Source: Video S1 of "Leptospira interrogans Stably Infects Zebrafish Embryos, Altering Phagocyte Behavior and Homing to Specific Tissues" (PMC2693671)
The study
The authors inject roughly 10 to 100 Leptospira interrogans serovar Copenhageni (strain Fiocruz L1-130), a spirochete bacterium, into wild-type AB zebrafish embryos about 30 hours post fertilization, by the caudal vein or the hindbrain ventricle. They use the transparency of the living embryo to watch early encounters between host and bacteria under the microscope.

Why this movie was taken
It is part of the basic description of the bacteria in the embryo shortly after injection. It is a single grey-scale panel, DIC (transmitted light), with no fluorescence shown; the view is of the hindbrain ventricle. An arrow in the first frame points to a thin, line-like object; the caption says the movie shows a single leptospire. Whether this bacterium had been stained with the dye SYTO 83 is not stated. The movie has 52 frames; the frame interval and exact time after injection are not given, and no clock is printed. Scale bar 20 µm.

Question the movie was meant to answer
What can be seen of an individual leptospire's shape, position and behaviour inside the living embryo soon after injection?

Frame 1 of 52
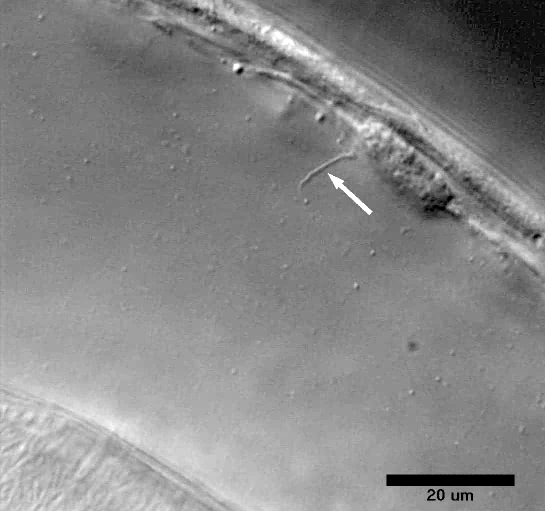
A single leptospire lies free in the fluid of the embryo's hindbrain ventricle, close to the ventricle's thin outer covering. That covering, which should be roof epithelium beneath embryonic skin, runs along one side of the cavity. The tissue facing it is probably hindbrain neuroepithelium, and the fluid between them carries small granules of unknown origin.

The bacterium spans about 10 µm end to end, within the known range for leptospires. Its true body is only about 0.1-0.2 µm thick, so optical blur sets its apparent width and hides the fine helical coils. It is gently curved, with a slight bend toward each end. In other work, leptospires swim by rotating two periplasmic flagella, one anchored at each pole, which turn the cell body and shape its ends into hooks or spirals. One still frame cannot show whether these motors are running.

One end points toward a granular, cell-sized bulge on the inner face of the covering, within a micrometre or two. This could be a macrophage or simply a thicker roof cell; without a marker, neither identity nor contact is established. The coming frames test whether the bacterium swims, drifts, writhes in place or stays tethered there, and whether the host cell responds.

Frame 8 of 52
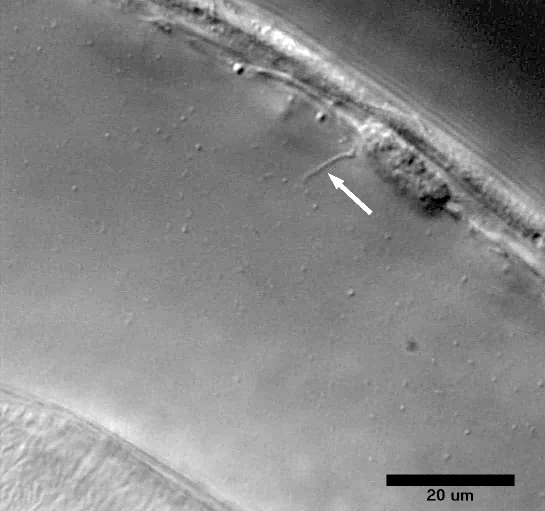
The leptospire appears to be held by one end at the ventricle lining rather than swimming or drifting. Its near end stays within about a micrometre of the granular bulge in every frame, while small granules in the surrounding fluid change position from frame to frame, as Brownian motion or slow flow would produce. A loose bacterium should also have wandered, so the first note's "free in the fluid" now looks doubtful. Adhesion of one pole to the cell or its matrix is the likely cause, though contact itself is not resolved.

The body still flexes. The near end is almost straight toward the bulge midway through the interval, then kinked again, and the far end swings by about a micrometre and fades, probably tilting out of focus. Running flagellar motors could reshape the ends this way, but thermal motion of a tethered, flexible cell could too.

The bulge keeps its place and general outline, with no visible extension around the bacterium, so there is no evidence of engulfment yet.

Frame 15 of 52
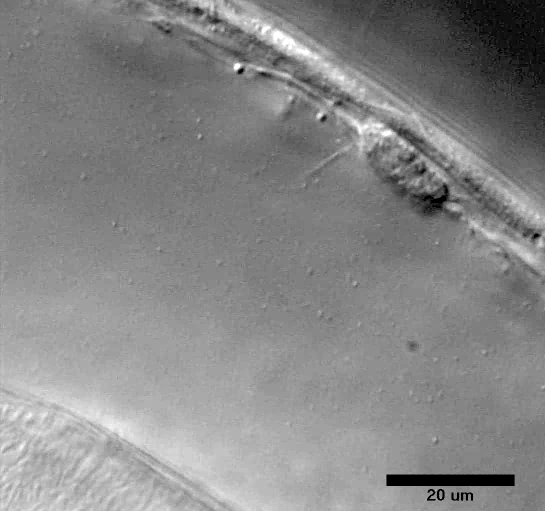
The leptospire still makes no headway: it stays beside the granular bulge and changes shape in place. Its near end switches between a kink and a nearly straight line more than once, and by now the whole visible body is straighter, with that end about a micrometre nearer the lining. The far end has hardly moved, so this is bending or a small tilt, not travel. Part of the body fades, probably as it leaves the focal plane.

The repeated reshaping shows a flexible body, but with no frame interval, flagellar rotation cannot be told from thermal bending. One fluid granule that can be followed jitters and shifts only about 1.5 µm over this interval, which suggests Brownian motion and no strong flow. The earlier argument that a loose bacterium should have wandered was therefore too strong. Polar attachment remains likely, but a non-swimming cell lingering there is possible.

The bulge puts out no visible extension around the bacterium.

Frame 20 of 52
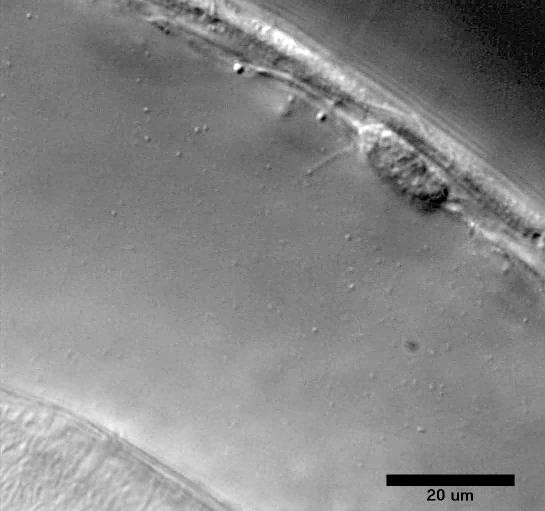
The leptospire remains beside the bulge, and its near end reshapes again without the cell travelling. The last couple of micrometres go from nearly straight to a sharp hook turned toward the bulge, most obvious one to two frames into the interval, then appear almost straight again by its end. The rest of the body stays nearly straight, so the bending is concentrated at this pole.

That localisation fits the hook-shaped ends that periplasmic flagella give leptospires in other work. A hook turning about the body axis would look bent side-on and straight edge-on, so rotation is possible, but a kink swivelling passively at an adhesion site could look the same. The visible body also looks somewhat shorter at the close, probably because the far end is tilting out of focus; a granule near that tip makes its limit uncertain.

Continued proximity while fluid granules rearrange favours polar tethering without proving contact. The bulge shows no engulfing response.

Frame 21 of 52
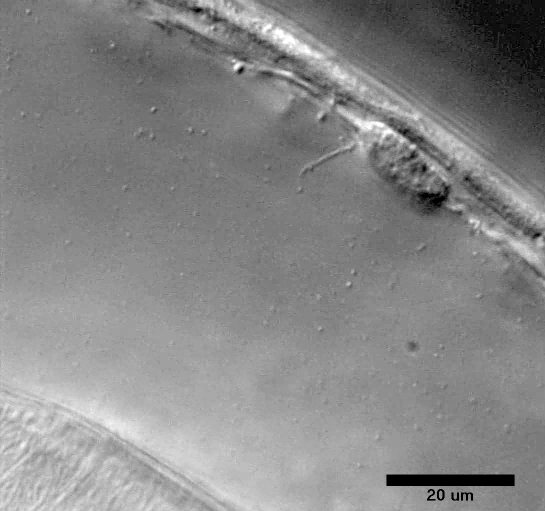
The leptospire is still held beside the bulge, and nearly all of its body is now visible again: about 9.5-10 µm, against roughly 8 µm one frame ago, so the bacterium had not shortened or been partly engulfed. The near end stays within about a micrometre of the bulge. The free end is now visibly bent away from the body axis, so the earlier note was wrong to suggest that bending belongs mainly to the attached pole.

Bends at both poles fit a leptospire with a flagellum at each end, but one frame cannot show that either is turning. Lining detail and several fluid granules also changed in sharpness together, so a small focus shift, rather than tilting of the bacterium alone, probably explains much of the return to view.

Trackable granules moved only about 0.5-1 µm, again without strong flow. The bulge sends out no visible extension.

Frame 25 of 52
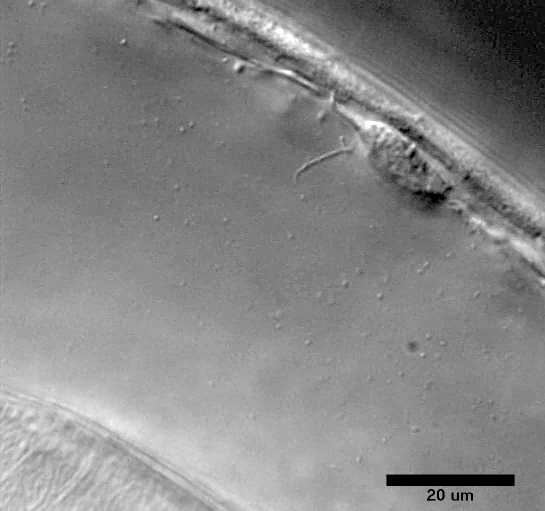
The leptospire still lies beside the bulge, and a short bar now seems to stand on its body close to the near end, rising toward a small spot about 1.5-2 µm away on the side of the ventricle covering. The shape looks like a sharp hook, but it is probably not the cell's tip: the body runs on about 1 µm past the bar toward the bulge. The spot is not a passing granule either. It has been present beside this end since the first frames and has stayed within about 1 µm, whereas granules in the fluid leave such a small area within a few frames.

The spot and bar are therefore more likely part of something held in place and lying mostly at another depth, either a folded part of the same bacterium or a second filament. Leptospires do form hooked ends when a periplasmic flagellum bends the pole (PMC4820103), but this shape is weak evidence for that.

The far end is bent more clearly than before. The near end moves away from the lining by somewhat under 1 µm, which Brownian motion or a slack tether would allow, so contact may be loose or absent. The bulge shows no extension following the bacterium.

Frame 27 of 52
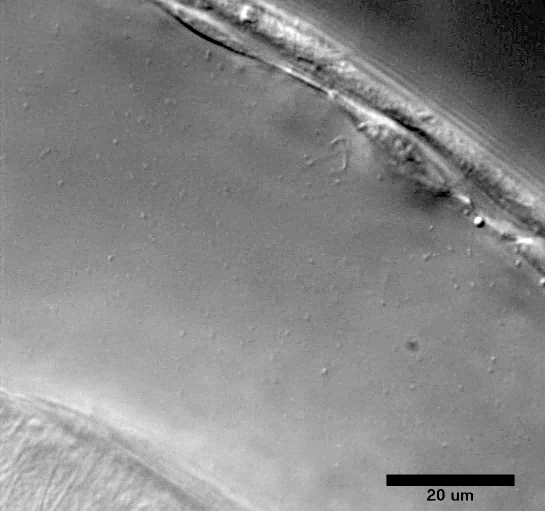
The focal plane has moved to another depth, revealing a second stretch of filament lying across the leptospire's near end, so rapid rearrangement of the bacterium need not explain the change. A thin bar, about 4-5 µm long, appears first, running from the long-standing spot across the still fully visible body and out on its other side. It then resolves into a strand about 6-7 µm long, bent at both ends, while the original body fades to a short segment.

For one frame the bar and the whole 10 µm body are in view together, with the body's tip reaching about 1 µm beyond the crossing. The strand is therefore not simply the original body bent into a new shape. It could be a second leptospire held close by, or a further length of the same cell that loops back through depth. The caption says single, but continuity is not resolved.

The bulge and ventricle covering change sharpness together, and a round bead appears beside the lining. The bulge's altered look is therefore not evidence of a host response.

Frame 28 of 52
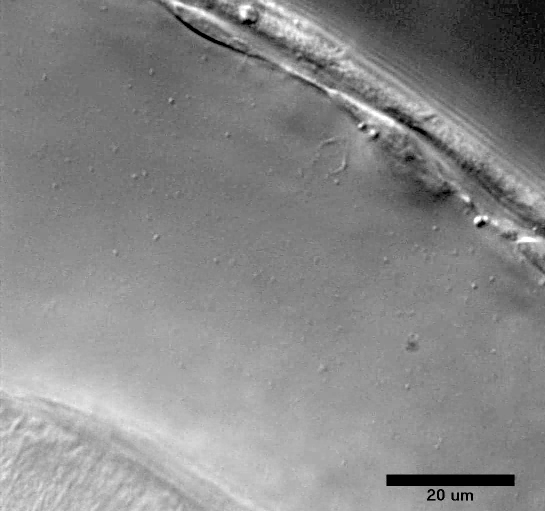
The curved filament stays beside the bulge, but focus is still moving through it, so its changed outline need not mean it moved. It now shows as two pieces, an arc and a short bent segment, each about 3-4 µm long, with an unseen gap between them. The straighter body seen earlier is no longer distinguishable.

If the pieces join, the filament makes an open C about 10 µm along its curve. That alone is a full leptospire's length: cultured wild-type L. interrogans average about 9.4 µm, and about 99% are under 15 µm (PMC4820103). Since the original body was visible at the same time as this strand, one folded cell would have to be nearly 20 µm long. Such lengths are quoted for the species (PMC7225975), but two cells lying together now seem at least as likely. A continuous bend would suit a flexible bacterium, but does not show that the flagella are running.

Two refractile beads appear at the bulge margin while most fluid granules are replaced by others. They are probably host granules or vesicles entering focus, not evidence of bacterial uptake.

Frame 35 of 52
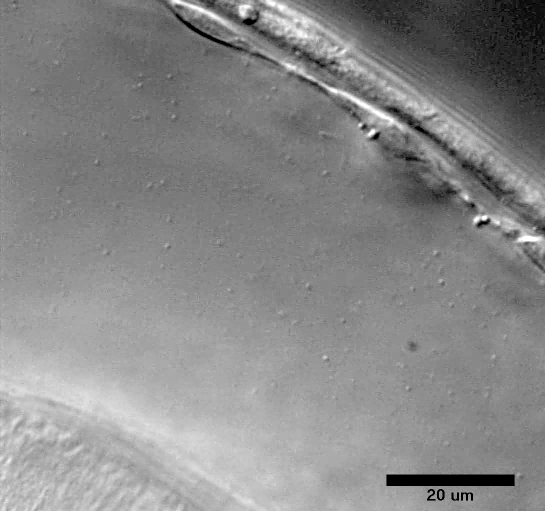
The curved filament holds its place beside the bulge while its upper end changes pose. Its C opens within one frame into an oblique upper arm, about 4 µm long, and a separate segment running away from the covering. This segment stays within about half a micrometre of where the strand was first seen, faint but traceable to the end of the interval. The upper arm meanwhile turns level, shortens to a strand with a bent tip, and ends as a small trace near the same spot. Midway, a broad, blurred third piece lies on the ventricle side, either a lower arm of the C or the original body at another depth.

The beads at the bulge margin and the covering stay mostly sharp, with only slight focus shifts, so focus alone cannot explain the changing arm; the end is probably flexing or turning through depth. Flagellar rotation or passive wobble could do this. A segment that stays put while its end reorients suggests a filament that is held or confined, not swimming.

A dark streak sharpens inside the bulge, but it develops from a spot already there and does not connect to the filament, so it is not evidence of uptake. The bulge again extends nothing around the bacterium. The few fluid granules that can be followed shift only about 1-3 µm, arguing against a strong current.

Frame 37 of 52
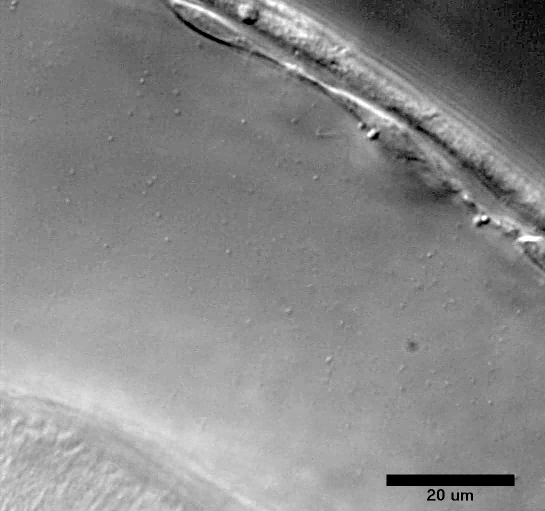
The filament's upper end is still beside the bulge and now shows a sharp bend. It first appears as a V, with a short arm of about 1.5 µm and a longer one of about 3 µm, then one frame later as a more open L that has barely moved. The angle may really be opening, or the bend may simply be turning through depth.

Only about 4-5 µm of filament is clear. The straight segment that held its place through the previous interval has faded almost to nothing, but small focus shifts accompany this, so it probably lies just out of focus. A bent end shaped by a periplasmic flagellum would fit, as would a fold farther along the body, and neither shows a running motor. The visible piece lies roughly 3-4 µm from the beaded bulge margin, so it gives no support for contact there, though an unseen part could still be tethered.

The bulge, its beads and its dark streak are little changed, with no visible host response.

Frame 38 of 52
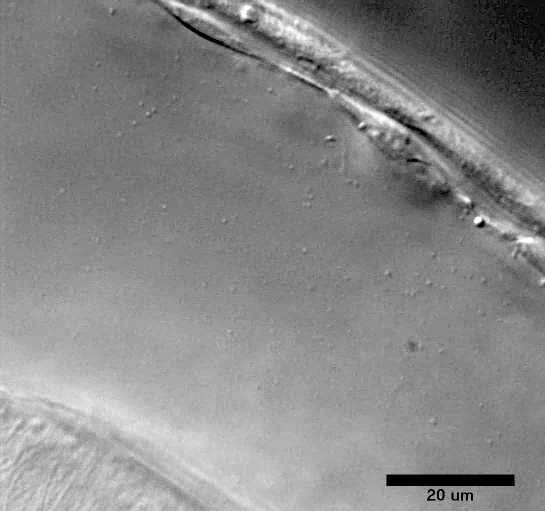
The microscope's focus shifts, and the filament's straight segment comes back into view just where it was several frames ago, so it had stayed beside the bulge all along. The segment is about 5-6 µm long and faint but distinct. Close to its upper end the bent piece is replaced by a compact refractile body, about 1.5-2.5 µm long, which could be that end seen partly end-on, or a fluid granule. The covering, the bulge and the marginal beads all change appearance in the same step, with one prominent bead disappearing and a paired one becoming single, so the bacterium need not have moved.

A segment keeping its place while granules wander suits a filament that is tethered or trapped near the lining. It lies about 3-4 µm from the sharp bulge margin, but a blurred part of the bulge at another depth reaches closer, so contact can be neither shown nor excluded.

At this depth the bulge contains a cluster of rounded, roughly micrometre-sized granules or vesicles, and its dark streak is sharper. Vesicle-rich cytoplasm would suit a macrophage, but also a roof cell, so identity remains open. Since these details appear with the focus change, they are not evidence of activation or uptake, and the bulge shows no clear extension toward the bacterium.

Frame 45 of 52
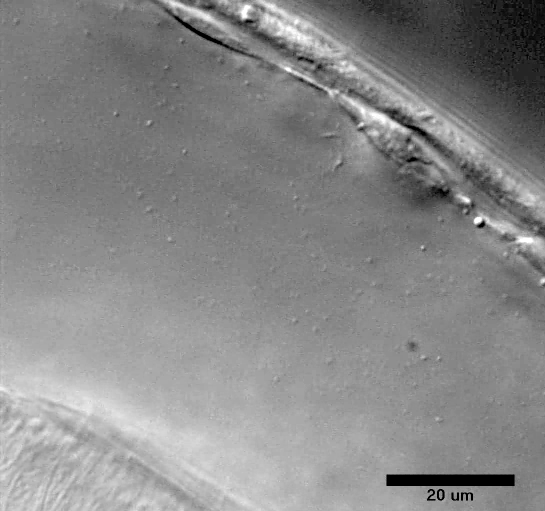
The filament beside the bulge now shows as one bent body: an upper arm of about 3 µm meets the straight segment of 5-6 µm at a sharp corner, visibly joined in several frames. Together they measure about 9 µm, a whole leptospire's length. A fainter streak sometimes leads off from the foot of the segment toward the open ventricle, perhaps a further bent end or a second cell out of focus.

The straight segment holds within about 1 µm until near the end, then shortens to a bent piece of about 2-3 µm. The upper arm is much more changeable, alternating from frame to frame between a bar and a compact dot. A bent end turning around the body axis would look like a bar side-on and a dot nearly end-on. The bulge and lining stay equally sharp, so focus drift explains little here, and the end is probably changing pose. In leptospires, flagellar rotation makes a hooked end gyrate without moving the cell when both ends turn symmetrically (PMC4820103), which would fit. Passive wobble of a held, flexible cell would also fit, and a passing granule could mimic one dot.

Lingering while fluid granules rearrange suits a loose tether, but the sharply visible parts stay a few micrometres from the bulge. The bulge sends out no extension, though its dark streak begins to deepen in the last frame.

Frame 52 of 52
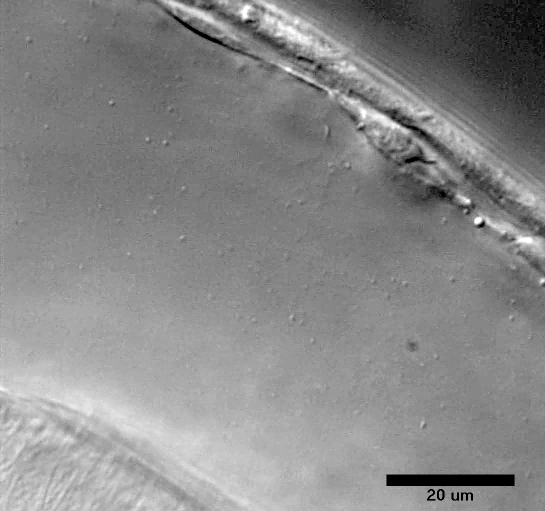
The filament stays beside the bulge to the end, its upper arm swinging back and forth almost on the spot. That arm, about 3 µm long, slopes at first, stands steep two frames later, lies level again for two frames, shrinks to a small dot, and in the last frame is steep once more. It therefore makes roughly quarter-turns more than once, each within one to two frames, while its centre shifts by only about 1 µm. A bent end sweeping around the body axis through depth would look like this, and a flagellar motor could drive it; passive wobble remains possible without a frame interval.

The straight segment below keeps its place but shortens and fades, leaving mainly dots at its foot, from which a faint streak still leads into the ventricle. The body is probably turning through depth. The arm keeps about 5 µm from the bulge's sharp margin, so a pole attached there is not supported now.

The host bulge does change: its dark streak deepens, lengthens and forks, its darkest area roughly doubling while the covering and bead stay equally sharp. Because focus looks steady, a real rearrangement inside the bulge is likely, such as a fold or cleft opening between or within cells. No filament reaches it and no extension surrounds the bacterium, so it is not evidence of engulfment or of a response to the leptospire.

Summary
The hindbrain ventricle is a fluid-filled cavity between probable neuroepithelium and a thin covering. In it, a leptospire lingers beside a granular bulge on the covering while fluid granules jitter and rearrange. No clock is printed, so times are frame numbers. At frame 1 the body is gently curved and about 10 µm long. Through frame 25 it bends at both ends without travelling, its near end kinking and straightening close to the bulge. A small spot beside that end never wanders off. As the focus shifts at frames 26-28, the spot proves to belong to a second stretch of filament crossing the still visible body: either more of the same cell, looped through depth, or a second leptospire. This strand then stays almost fixed to frame 52. Its straight middle shifts about 1 µm at most while its bent upper arm, about 3 µm long, repeatedly swings between level, steep and end-on (frames 39-52). In other work, periplasmic flagella bend and gyrate the cell ends; here thermal motion of a loosely held cell also fits. No engulfment is seen, but the bulge's dark streak deepens and forks at the end (45-52).

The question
The movie answers this partly. Shape is clearest: frames 1-25 show a thin, flexible filament, about 10 µm long when most of it is in focus (frames 1 and 21), with ends that bend; frames 39-42 show a filament bent sharply at a corner. The fine helical coils are not resolved. Position is fairly clear: it is outside visible host cells, in the ventricle near its covering, and it stays there longer than free granules do, though attachment is unproven. Behaviour is only partly answered: it reshapes and reorients nearly in place without sustained swimming. Active motility cannot be separated from passive motion without a frame interval. Whether the body of frames 1-26 and the strand of frames 26-52 are one cell remains uncertain.

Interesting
1. The strand and the original body are in view together at frame 26, and each is about a typical leptospire's length (cultured cells average 9.4 µm, PMC4820103). Two cells lying together are at least as likely as one nearly 20 µm long, despite the caption's "single". Fast z-stacks of fluorescent bacteria would decide; comparing live wild-type with motility-mutant and killed cells would show whether flagella drive the swinging arm.

2. The bulge contains vesicle-like granules and a dark streak whose darkest area roughly doubles and forks over frames 45-52 while the surroundings stay equally sharp. Confidence is moderate that this is real movement in a host cell and low about what it is: a fold, a cleft between cells or, speculatively, ingested material. A macrophage reporter line with labelled leptospires, imaged in depth beside uninjected embryos, would test this.

3. Small granules are suspended throughout the ventricular fluid, jittering without evident strong flow. The study's other hindbrain-ventricle movie shows almost none in its fluid, so they are not always present, though embryo, time and focus may differ. They could be host vesicles, debris or injected material. Uninjected and buffer-injected controls, particle tracking at a known frame rate and membrane reporters would help identify them.

